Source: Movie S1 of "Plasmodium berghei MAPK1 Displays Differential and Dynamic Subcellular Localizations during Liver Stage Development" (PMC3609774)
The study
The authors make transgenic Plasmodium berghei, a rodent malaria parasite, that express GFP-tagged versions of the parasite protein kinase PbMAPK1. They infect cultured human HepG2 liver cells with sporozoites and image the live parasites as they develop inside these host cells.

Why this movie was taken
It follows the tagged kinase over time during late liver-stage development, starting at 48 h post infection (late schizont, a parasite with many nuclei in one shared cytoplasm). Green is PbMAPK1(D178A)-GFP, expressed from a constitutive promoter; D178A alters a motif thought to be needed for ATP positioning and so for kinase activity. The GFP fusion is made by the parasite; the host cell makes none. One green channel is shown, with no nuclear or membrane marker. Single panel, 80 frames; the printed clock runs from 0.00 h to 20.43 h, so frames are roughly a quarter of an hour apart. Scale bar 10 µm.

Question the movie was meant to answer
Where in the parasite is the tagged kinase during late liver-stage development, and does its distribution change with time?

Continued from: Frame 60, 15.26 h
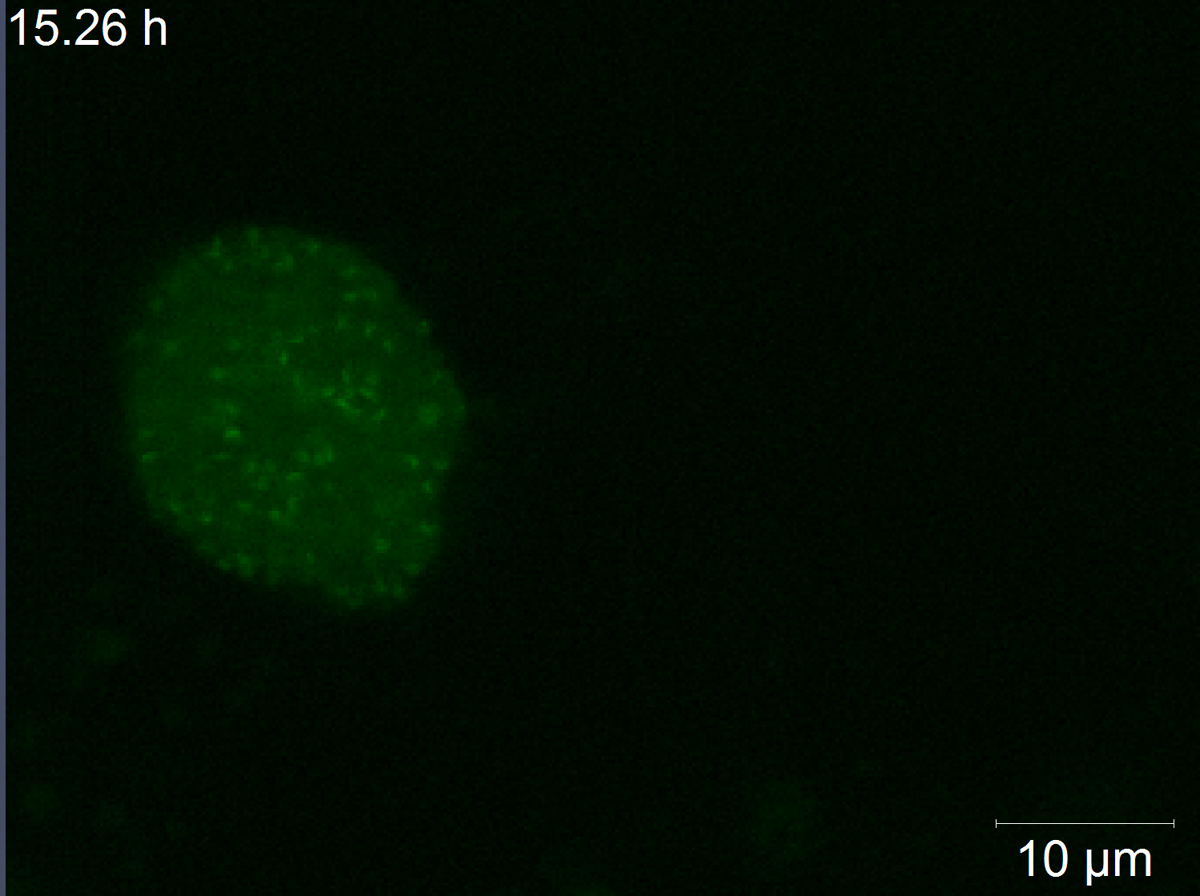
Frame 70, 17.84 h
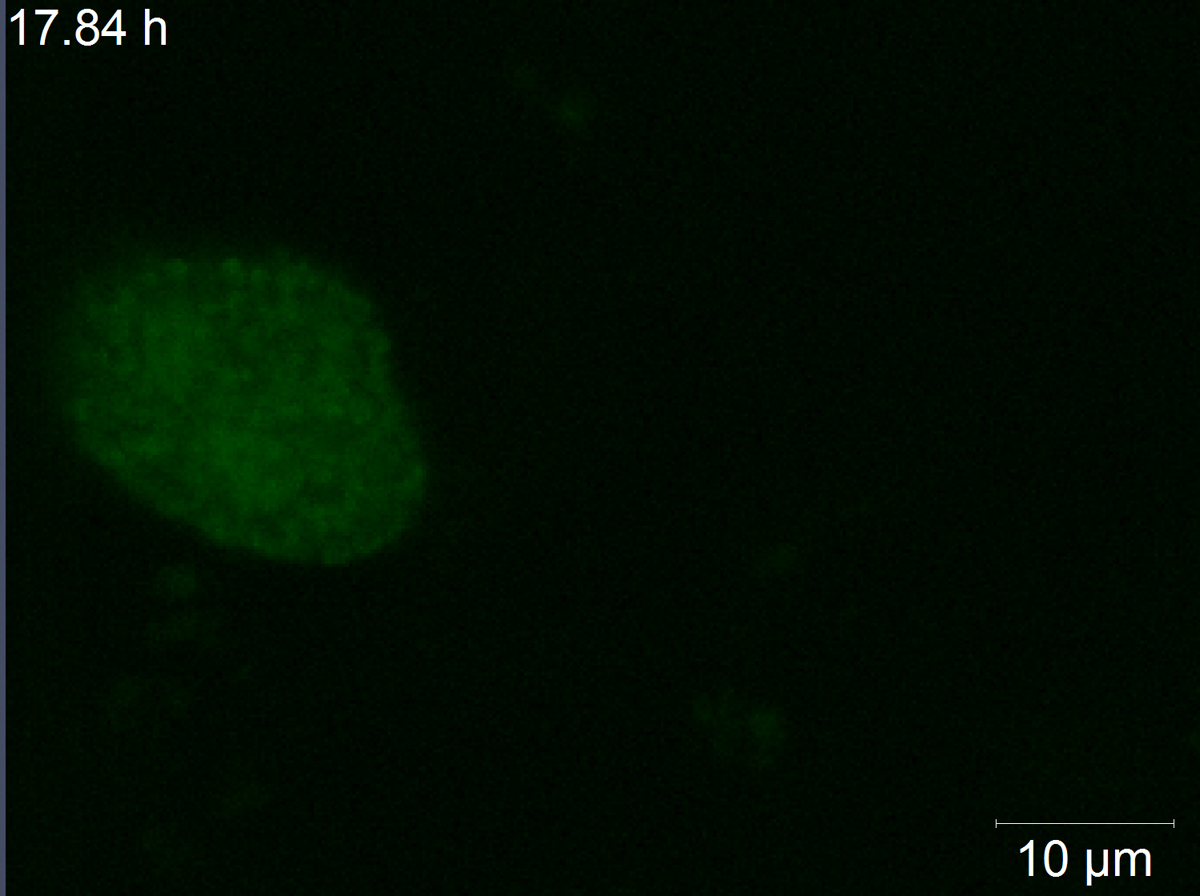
The D178A kinase is leaving its discrete foci, so this recruitment is transient. Bright foci fall to about half their peak number by 16.03 h, and scarcely any remain at 17.58 h. At 15.78 and 16.03 h some are joined in short arcs or ring-like groups inside the parasite, and faint arcs persist to about 17.07 h. The total kinase signal in the section barely changes between 15.52 and 17.84 h, while the diffuse signal rises slightly, so the fusion is probably being redistributed rather than lost. It may have been released or spread along membranes around the former sites. Fading by focus alone is unlikely, since the parasite edge stays fairly sharp on most sides, though one end blurs.

Reversal also argues against stable protein aggregates. A finer mottle spreads from about 16.3 h, roughly 1 µm beads appear along the periphery by 17.33 h, and by 17.84 h they form a row there. Around 66 h after infection, this could be the cytoplasm being subdivided into merozoite-sized units, with kinase inside them or on their new membranes. Without a membrane marker, beading is only suggestive: no merozoite is separate. The vacuole's contents remain together, in a section about 12% smaller than at the foci's peak.

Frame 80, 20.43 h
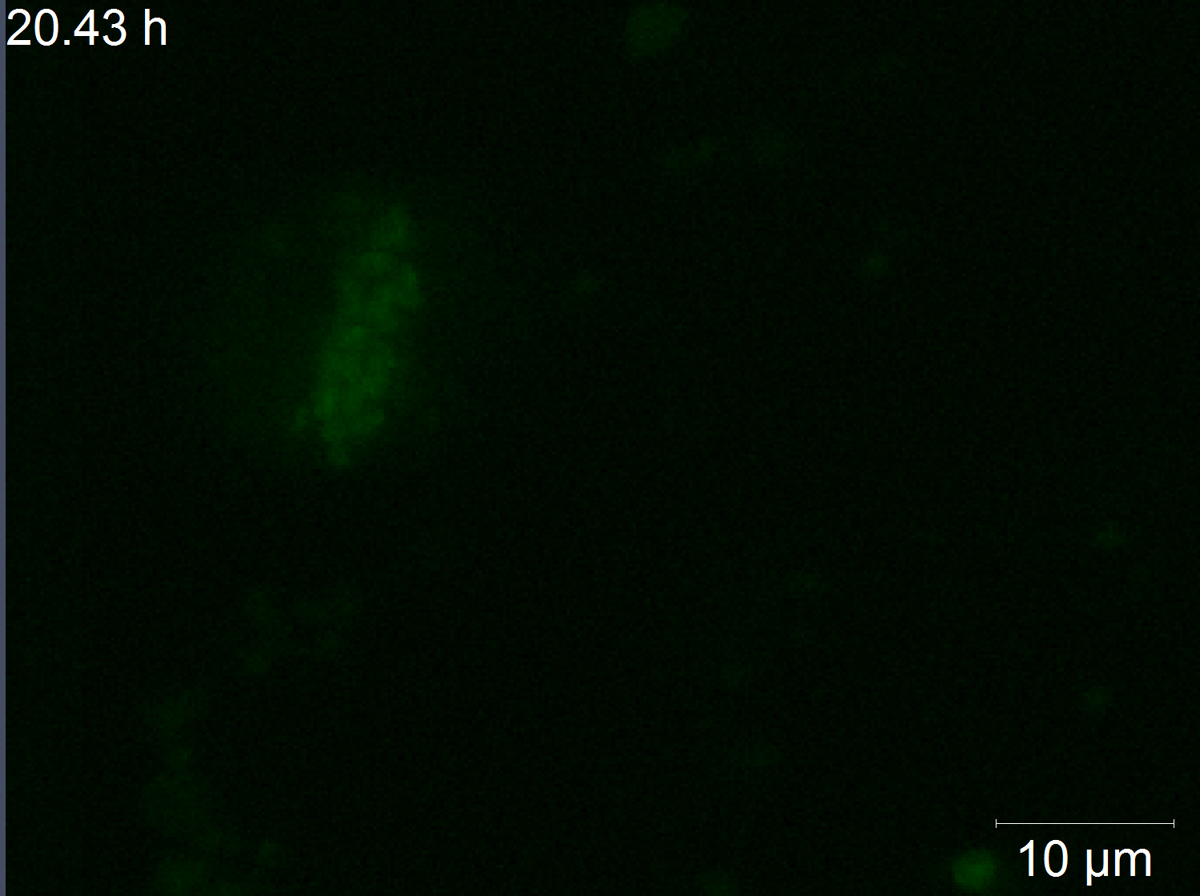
The schizont has probably finished dividing into merozoite-sized units, and the compact mass then breaks up, about 67 h after infection. The fine beading spreads across the roughly 20 by 16 µm parasite through 18.62 h, strengthening the subdivision reading. By 18.88 h the smooth edge has become knobbly, and by 19.14 h only a ragged cluster about 10 by 12 µm, made of roughly 1 µm units, is in focus. Loss of the vacuole membrane would explain this sudden change, since in other work it ruptures only once merozoites are complete [PMC3164640] and the infected cell then rounds up and detaches [PMC5388802].

The cluster narrows to a band by 19.65 h, about 6 by 15 µm at the end, inside a roughly round haze 16–18 µm across. A rounded cell lifting or tilting out of focus could leave this partial section, so merozoites need not have been lost. The haze may be unfocused merozoites or leaked kinase. The units do not visibly spread through a host cell, as freed merozoites would, so vacuole rupture is an inference; without a membrane marker, parasite collapse and death remain possible.

The D178A kinase remains with the units, but whether it sits in their cytoplasm or at their membranes is unresolved. No released merosome is identifiable.

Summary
A *P. berghei* schizont in a HepG2 cell is a syncytium that must be partitioned into merozoites. From 0 to about 9 h (48–57 h post infection) the D178A kinase spreads through the parasite, which remains roughly 17–24 µm across. Thin kinase-poor clefts appear from 5.4–6.5 h, some reaching notches at the edge. A pocket traceable from 6.5 h and a flank cleft seen from 9.05 h last to about 11.9 h, so partial infolding, as in early cytomere formation, is likely. Other surface dents come and go and were probably host-cell deformation.

From about 9.0–9.6 h a few specks of kinase appear, some where clefts ran. Foci multiply, and at 13–14.5 h lie in rows bordering foci-free regions about 8 µm wide. By 15.26 h about 60 dots and short bars fill the section. Most disperse by 17.6 h, without loss of total signal. Roughly 1 µm beading then appears, probably marking merozoite-sized units. From 18.88 h the smooth outline breaks down into a ragged group of such units, consistent with vacuole rupture, although parasite death is not excluded. By 20.43 h only a narrow band of units remains in focus.

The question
The tagged kinase is in the parasite throughout, and its distribution changes: dispersed (0.00, 5.17, 8.28 h), a few specks (from about 9.6 h), increasingly in foci (12.67–15.26 h), largely out of foci again (17.84 h), then in merozoite-sized units (18.62–20.43 h). Constitutive expression makes relocation likelier than a burst of synthesis.

The movie answers the timing clearly but the location only partly. The foci's rows and edge placement suggest infolding membrane or structures beside it, but without nuclear or membrane markers they cannot be assigned. The early diffuse signal cannot be divided between cytoplasm and nuclei, nor the late signal between cytoplasm and membrane. A second D178A parasite in the companion z-stack has similar bars and rows at 54 h, so the pattern recurs and its timing varies. Neither movie has a wild-type fusion, so they cannot show whether D178A alters the pattern. If D178A is inactive, the foci do not need the fusion's own activity.

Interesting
1. Foci begin near clefts, form rows around foci-free regions, then largely disperse by about 8 h after the first specks, as beading begins. They could mark sites where merozoite formation is being organised: infolding plasma membrane, spindle-pole regions, nascent inner membrane complexes or apicoplast branches. The reversal is clear; its meaning is a guess. Co-imaging plasma membrane, centrin, inner membrane complex and apicoplast markers, with GFP alone as a control, would test this.

2. The parasite shifts over 30 µm by 15.26 h while its surface indents and recovers. The HepG2 cell probably carries and squeezes the vacuole, although stage drift could contribute to the shift. My confidence is moderate. Labelled host membrane and actin, fixed fiducials and actomyosin inhibition would separate these.

3. The clefts and then the rows of foci both outline lobes several micrometres wide, so cytomeres may be visible mainly through where the kinase is missing and later where it gathers. Later the section shrinks to about 20 by 16 µm before breaking down, while its total signal stays nearly constant, which fits compaction but could also be a changed section. My confidence is low to moderate. Z-stacks with plasma-membrane and vacuole-membrane markers, plus a death marker, would test this and the rupture reading.

